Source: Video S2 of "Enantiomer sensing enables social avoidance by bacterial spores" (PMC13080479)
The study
The authors expose dormant Bacillus subtilis spores to the two mirror-image forms of alanine (L-ala and D-ala), alone or combined, and to secreted material from other bacterial species, and test how the spores respond.

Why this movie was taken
It is part of a systematic map of germination over many pairs of L- and D-ala concentrations. Spores of the non-domesticated strain NCIB 3610 sit under agarose pads and are imaged by phase contrast at 30°C, with no fluorescent marker. Dormant spores are phase-bright; germinated (hydrated) spores are phase-dark. The 20 panels form a grid: L-ala rises from left to right (0.001, 0.01, 0.1, 1, 10 mM) and D-ala from bottom to top (0, 0.02, 0.2, 2 mM). According to the methods, D-ala is mixed into the pad and L-ala is added on top. The clock shows hours:minutes, 00:00 to 02:00; images were taken every 5 min. Scale bar 10 µm.

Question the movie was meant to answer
In each combination of L- and D-ala, do the spores change state, how many, and when?

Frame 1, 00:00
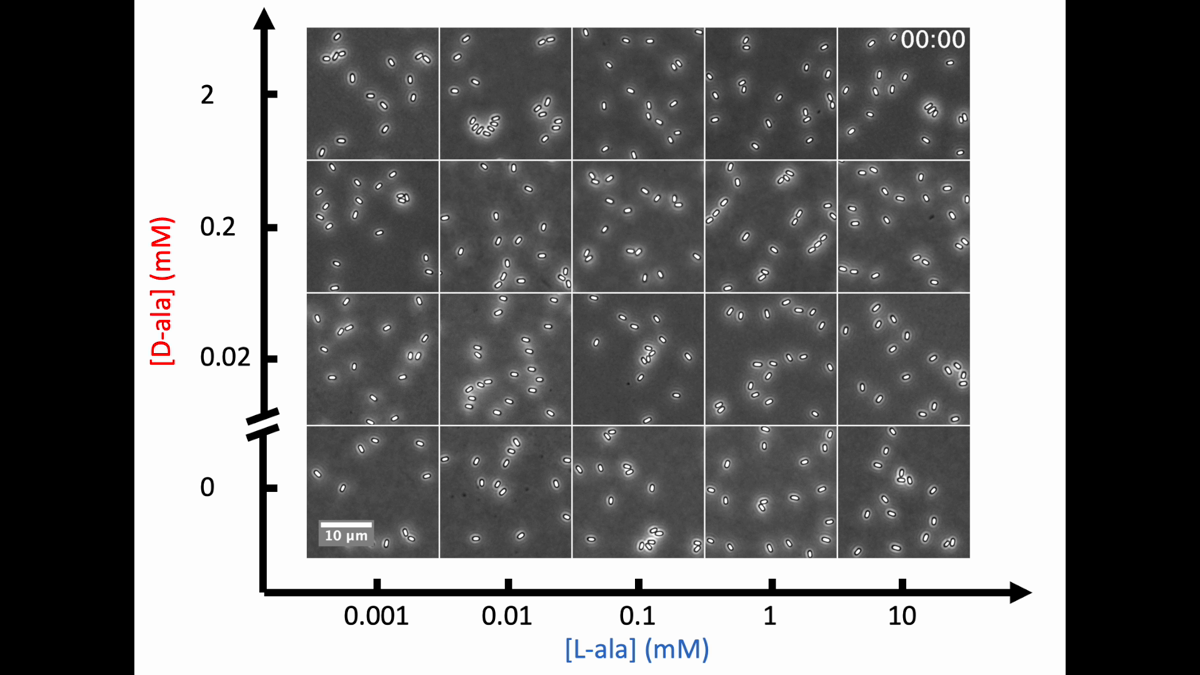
Each *Bacillus subtilis* spore is a dormant cell whose core is kept very dry and packed with calcium dipicolinate (Ca-DPA), enclosed by an inner membrane, a thick peptidoglycan cortex and a protein coat. Its dry, refractile core makes it phase-bright.

From other work, L-alanine crosses the coat and binds the GerA receptor complex in the inner membrane. The activated spore releases cations, then Ca-DPA through SpoVA channels. The enzymes CwlJ and SleB break down the cortex, and the core takes up water and swells. This needs no new gene expression, so a committed spore can turn phase-dark within minutes, after a lag that varies between spores. D-alanine is known to antagonise L-alanine sensing, probably by competing at GerA, and spore-associated alanine racemase can interconvert the two forms.

The grid therefore asks whether the spores respond to L-alanine alone or to its balance with D-alanine, and whether D-alanine alters how many germinate, when, or both.

At 00:00 the spores in all 20 conditions appear dormant: all are phase-bright, singly or in small clusters, even with 10 mM L-alanine and no D-alanine. No core has visibly hydrated, so every condition starts from the same baseline, although early receptor activation or ion release would not necessarily show here.

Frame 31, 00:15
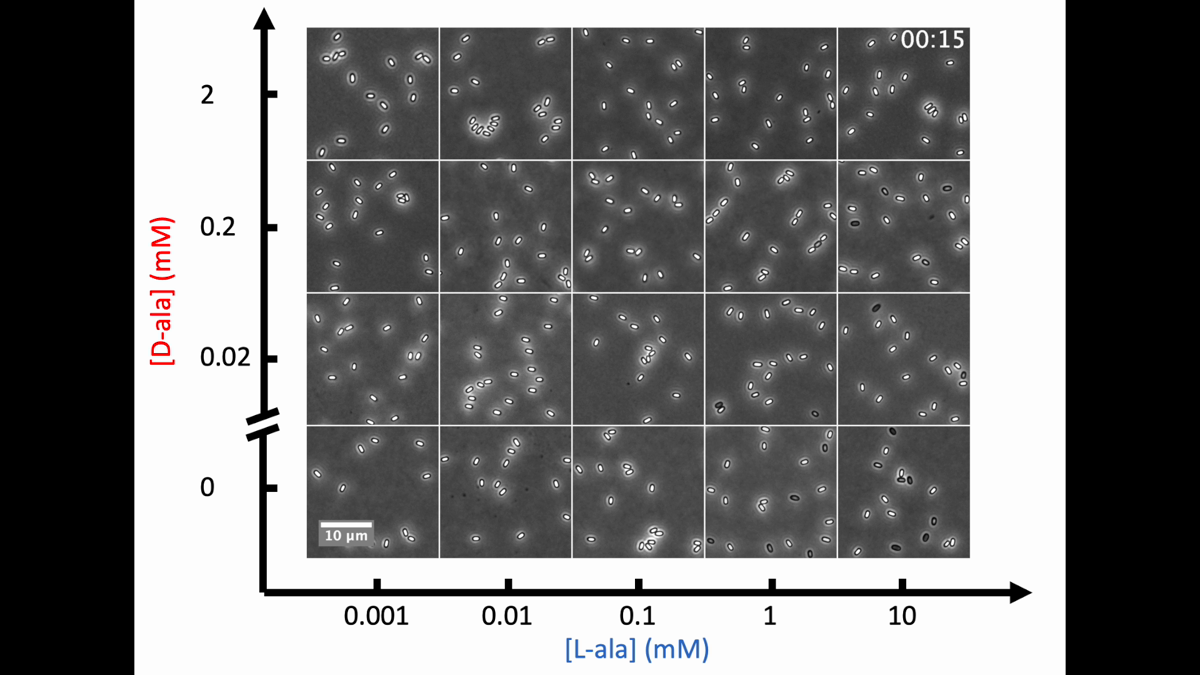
Germination has begun, but only where L-alanine is at least 1 mM and D-alanine at most 0.2 mM. At 00:05 every spore is still bright. By 00:10 a few have lost brightness at 10 mM L-alanine, mostly without D-alanine, and by 00:15 six or seven of the 15 there have done so. Several have followed at 1 mM without D-alanine, and a few at 1 or 10 mM with 0.02 or 0.2 mM D-alanine.

Each spore goes from bright to mostly dark within one or two 5-min images, as expected when Ca-DPA escapes and water enters the core; a few grey cores are probably caught partway. The lag before this step differs even between touching spores, so that spread probably reflects each spore's own receptor number or threshold rather than local L-alanine supply. The initial wait shared by all spores may be different: L-alanine was added on top of the pad, so part of it could be diffusion to the spores.

No spore has visibly germinated at 2 mM D-alanine, even with 10 mM L-alanine, which fits antagonism at GerA. Whether D-alanine blocks or only delays germination is still open, and the counts are too small to rank the lower doses.

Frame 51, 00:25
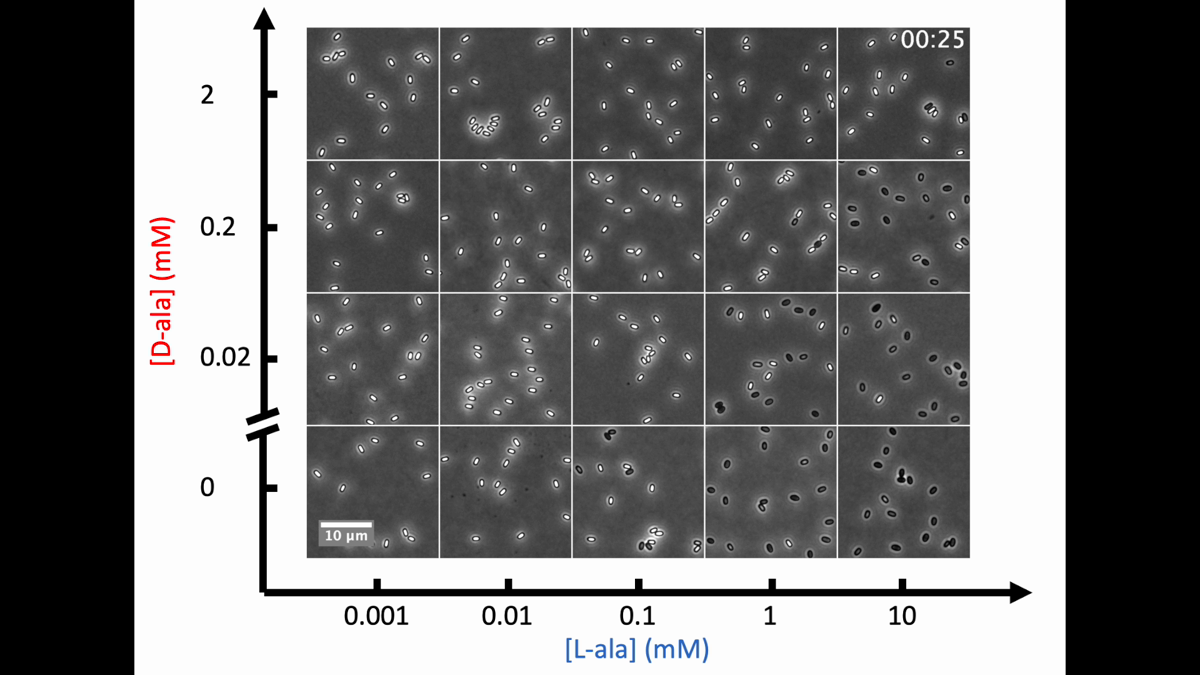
Germination is sweeping through the spores with ample L-alanine, while D-alanine sets how far it has gone. Without D-alanine, nearly all spores at 1 and 10 mM L-alanine have hydrated by 00:25, and 0.1 mM now also triggers a substantial minority, mostly after 00:20. So 0.1 mM can activate the receptors, but with a longer lag.

Just 0.02 mM D-alanine keeps every visible spore at 0.1 mM L-alanine dormant. At 1 mM L-alanine it holds back about a third (7 of 19); at 10 mM almost none remain fully bright. At 0.2 mM D-alanine, most spores germinate with 10 mM L-alanine but only two of 20 with 1 mM. The first spores have now darkened at 2 mM D-alanine with 10 mM L-alanine, so that dose is not a complete block.

Conditions with similar L-to-D ratios thus behave roughly alike: at 50:1, about two-thirds have changed at both 1/0.02 and 10/0.2 mM, as expected if the two compete at GerA. D-alanine delays at least some spores; whether others stay dormant is still open. Nothing has visibly germinated at 0.01 mM L-alanine or below.

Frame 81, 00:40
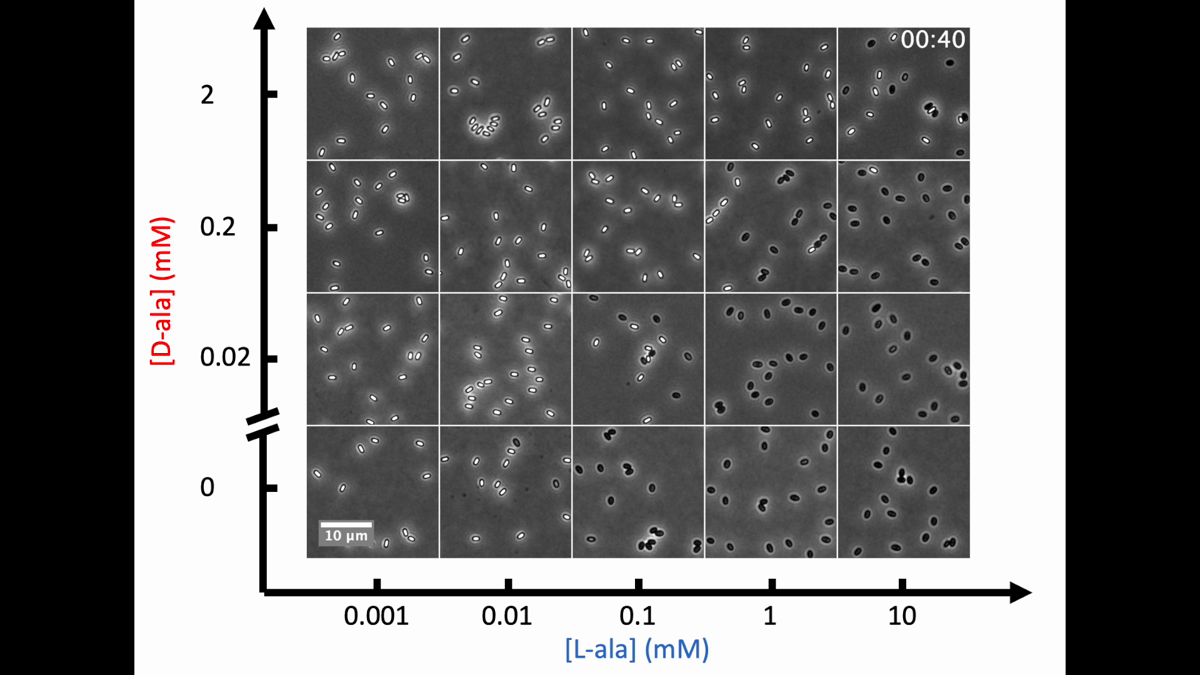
The L-to-D ratio now largely predicts which spores germinate, and many that D-alanine held back were only delayed. At a 50:1 ratio, all visible spores at 1 mM L-alanine with 0.02 mM D-alanine have hydrated by 00:40, and all but about one at 10 with 0.2 mM. At 5:1, roughly half or more have darkened at 0.1, 1 and 10 mM L-alanine, including spores at 0.1 mM that began only around 00:30. At 0.5:1 or lower, every spore remains bright, even with 1 mM L-alanine.

This strengthens the case for competition at GerA: D-alanine probably lowers receptor occupancy, so commitment takes longer. Absolute L-alanine still matters, because without D-alanine nearly all spores have germinated at 0.1 mM but only the first couple at 0.01 mM.

At 1 mM L-alanine with 0.2 mM D-alanine, a bright spore still touches one that germinated by 00:25, so Ca-DPA from a neighbour did not suffice to trigger it.

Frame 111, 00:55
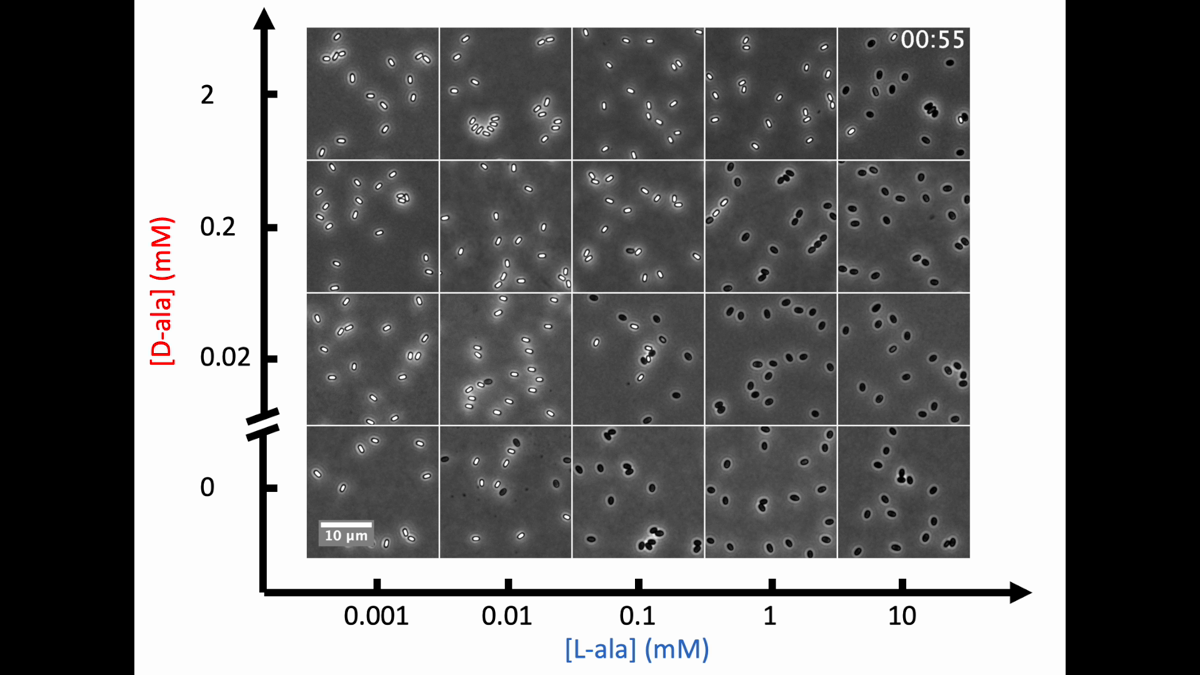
Spores near the edge of the permissive range are still committing one by one. At 5:1 L-to-D, all but two visible spores have hydrated at 1 mM L-alanine and all but about three at 10 mM, while at 0.1 mM several remain bright. The last spore at 10 with 0.2 mM D-alanine has also darkened. Without D-alanine, 0.01 mM L-alanine has now germinated five of 13 spores, up from two at 00:40. Because the same trickle occurs with no D-alanine present, it probably reflects weak GerA stimulation, with spores reaching threshold at different times, rather than D-alanine losing its hold.

The 0.5:1 boundary is no longer absolute: a single spore has turned grey in each of the 0.01/0.02 and 0.1/0.2 mM L/D conditions, though none at 1/2. Probably a few unusually sensitive spores reach the GerA threshold despite low occupancy; slow interconversion by alanine racemase is another possibility. Lower ratios and 0.001 mM L-alanine remain fully dormant.

The spore touching a germinated neighbour at 1/0.2 mM has now darkened, about 30 min after it. Contact therefore gave no rapid trigger, though a late contribution from Ca-DPA cannot be excluded.

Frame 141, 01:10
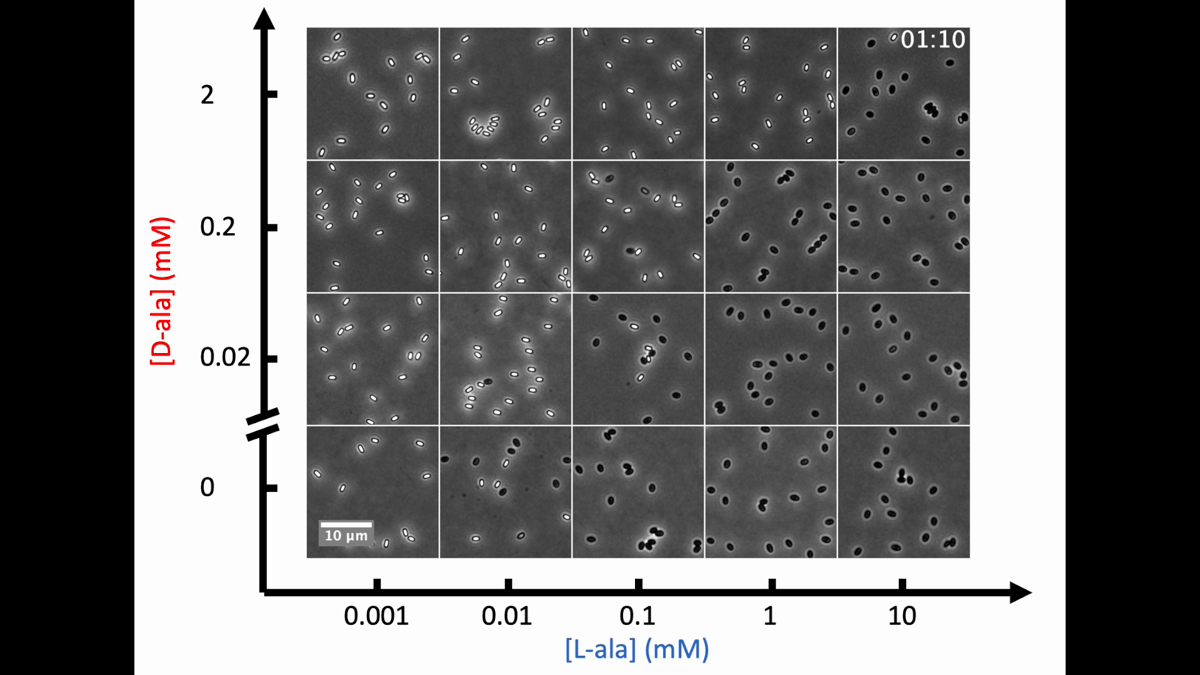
D-alanine is still lengthening the wait before commitment more than it slows the change itself. At 1 mM L-alanine with 0.2 mM D-alanine, the last two spores, which touch, both turn grey at 01:00 and are dark by 01:05, so all visible spores there have now germinated. At the same 5:1 ratio, two more spores lose brightness at 10/2 mM, leaving one bright, and one more at 0.1/0.02 mM, leaving four.

Contact is again not enough: the second of the two at 10/2 mM only turns grey at 01:10, 45 min after the spore it touches, and bright spores in the 0.1/0.02 mM cluster have bordered hydrated ones since 00:30. The paired response at 1/0.2 mM could reflect local Ca-DPA or chance.

Two more spores lose brightness at 0.1/0.2 mM, making three. The one that changed at 01:00 has fallen to about a fifth of its starting core brightness by 01:10, close to the pace elsewhere in the grid, so the few spores that do commit here still hydrate at a normal rate. No spore has responded at 1/2 mM, so the ratio is not a perfect predictor, though counts are small. Without D-alanine, 0.01 mM L-alanine has now germinated eight of 13.

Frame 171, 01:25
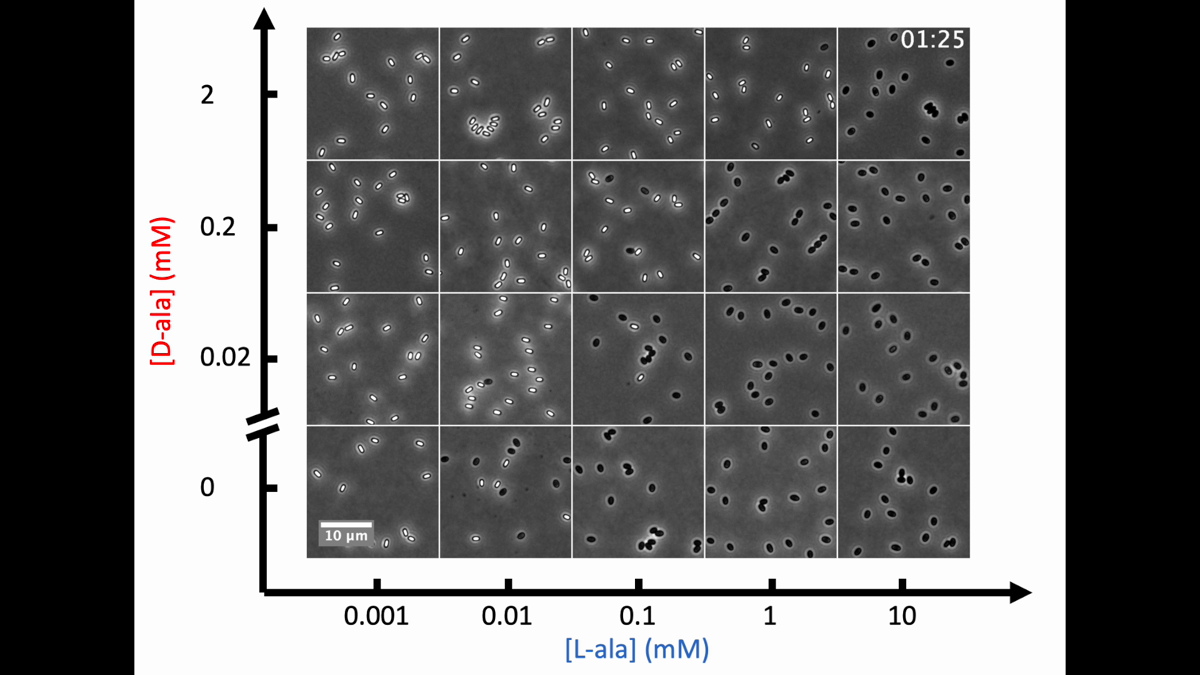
D-alanine's block is now leaking at the highest antagonist dose outside 10 mM L-alanine. At 1 mM L-alanine with 2 mM D-alanine, one spore loses its brightness at 01:15 and a second is grey by 01:25, both far from any germinated neighbour. All three 0.5:1 conditions have therefore produced a few responders, so the exception noted at 01:10 was largely a later start, and the ratio rule looks stronger. Most spores there remain dormant, probably because L-alanine occupies too few GerA receptors for all but the most sensitive.

At 5:1, the last bright spore at 10/2 mM, which stands alone, turns grey at 01:20 and is dark by 01:25, so even 2 mM D-alanine only delays germination when L-alanine is plentiful. Two spores in the same cluster at 0.1/0.02 mM hydrate by 01:20, leaving two bright. Local Ca-DPA might have helped, but they had touched germinated neighbours for a long time first.

At 0.1/0.2 mM, and at 0.01 mM L-alanine without D-alanine, recently grey cores darken further but no new spore commits. Lower ratios and 0.001 mM L-alanine remain dormant.

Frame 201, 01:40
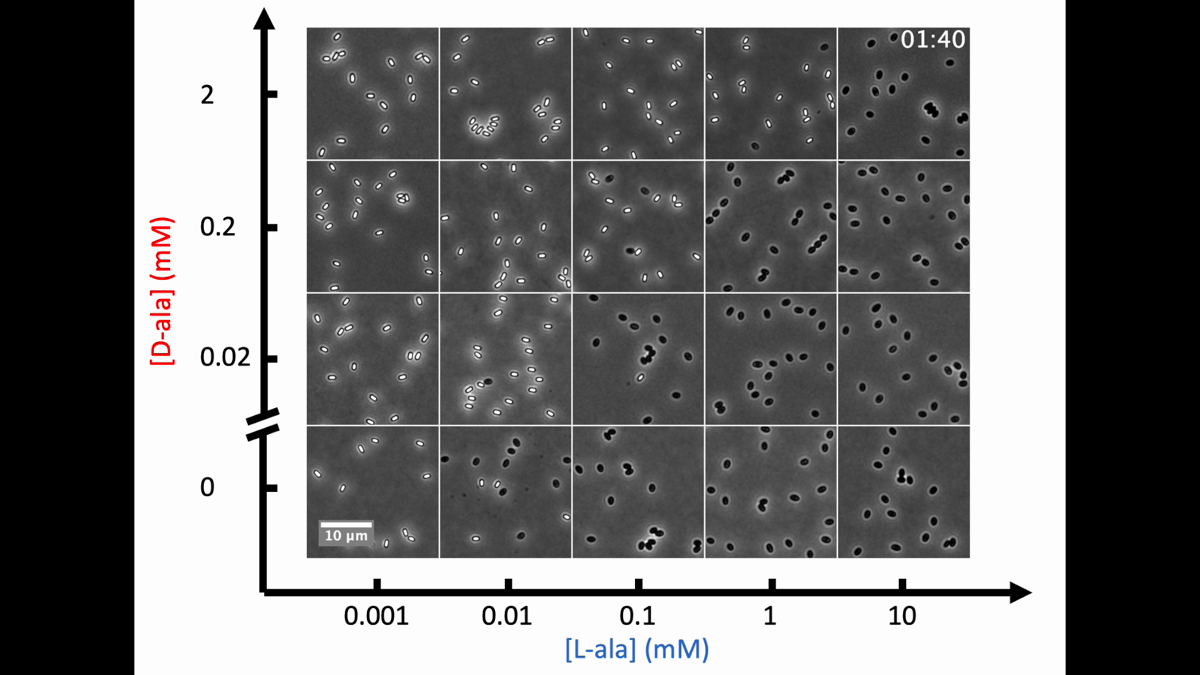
Germination has slowed to rare, late commitments, and both occur where GerA is probably only weakly stimulated. At 0.1 mM L-alanine with 0.02 mM D-alanine, one spore is still bright at 01:30, grey at 01:35 and dark by 01:40, leaving a single bright holdout. Spores in this 5:1 condition have therefore committed over about an hour, yet this one hydrates within roughly 10 min, so the lag, not core hydration, accounts for most of the spread. It does not touch a hydrated neighbour, so contact is not required.

Without D-alanine, one more spore at 0.01 mM L-alanine turns grey at 01:30 and then dark, bringing the total to about two-thirds. It lies in line with two germinated spores but is separated from the nearer one by a clear gap, so it too commits without contact.

No new spore responds in the three 0.5:1 conditions, so their leak remains small, probably confined to unusually sensitive spores. That argues against racemase rapidly removing D-alanine's block. Lower ratios and 0.001 mM L-alanine remain dormant.

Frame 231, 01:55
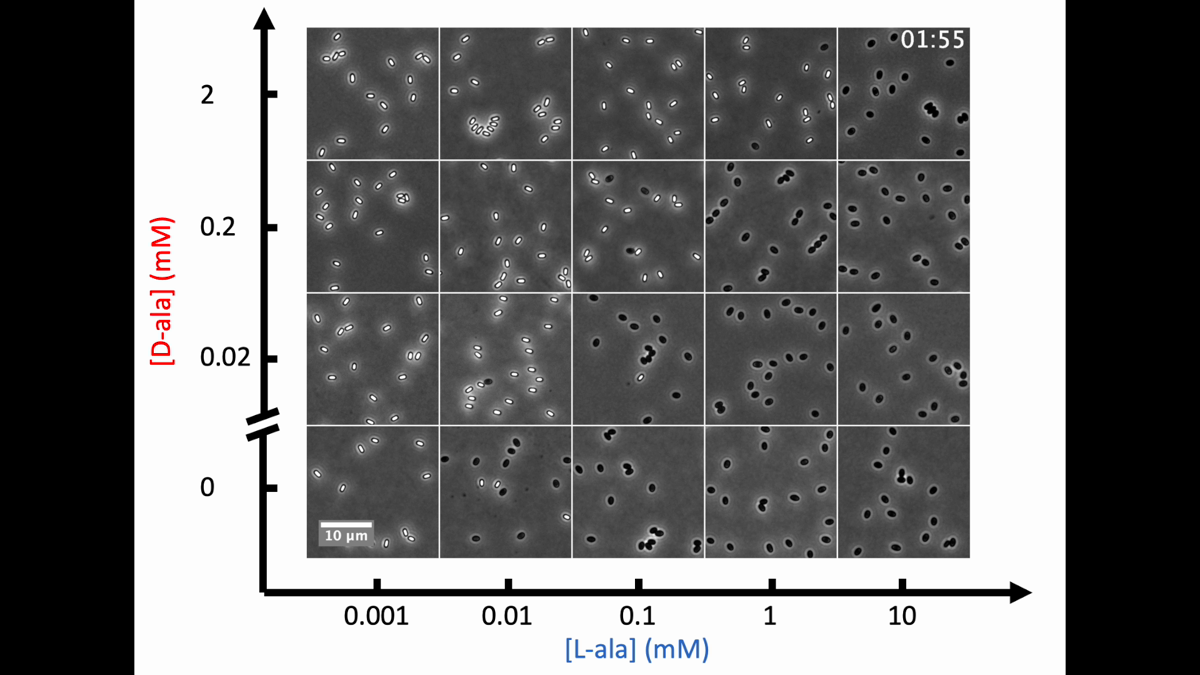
The population is nearly settled: the one new commitment is again where L-alanine is scarce and D-alanine absent. At 0.01 mM L-alanine, a spore still bright at 01:40 is grey at 01:45 and mostly dark by 01:50, bringing the total to about three-quarters. It lies several micrometres from any germinated spore, while a bright spore touching a hydrated neighbour stays dormant. The long, variable lag therefore probably reflects each spore's own GerA level or threshold rather than local Ca-DPA; other work likewise links faster germination to more receptors per spore (PMC12077093).

No new spore responds at 0.5:1, and the single holdout at 0.1/0.02 mM L/D stays bright. At 10/2 mM every visible spore remains dark.

Spores dark since about 00:25 remain compact ovals, with no visible outgrowth. Alanine thus opens germination, but growth probably needs more nutrients or time. Lower ratios and 0.001 mM L-alanine remain dormant.

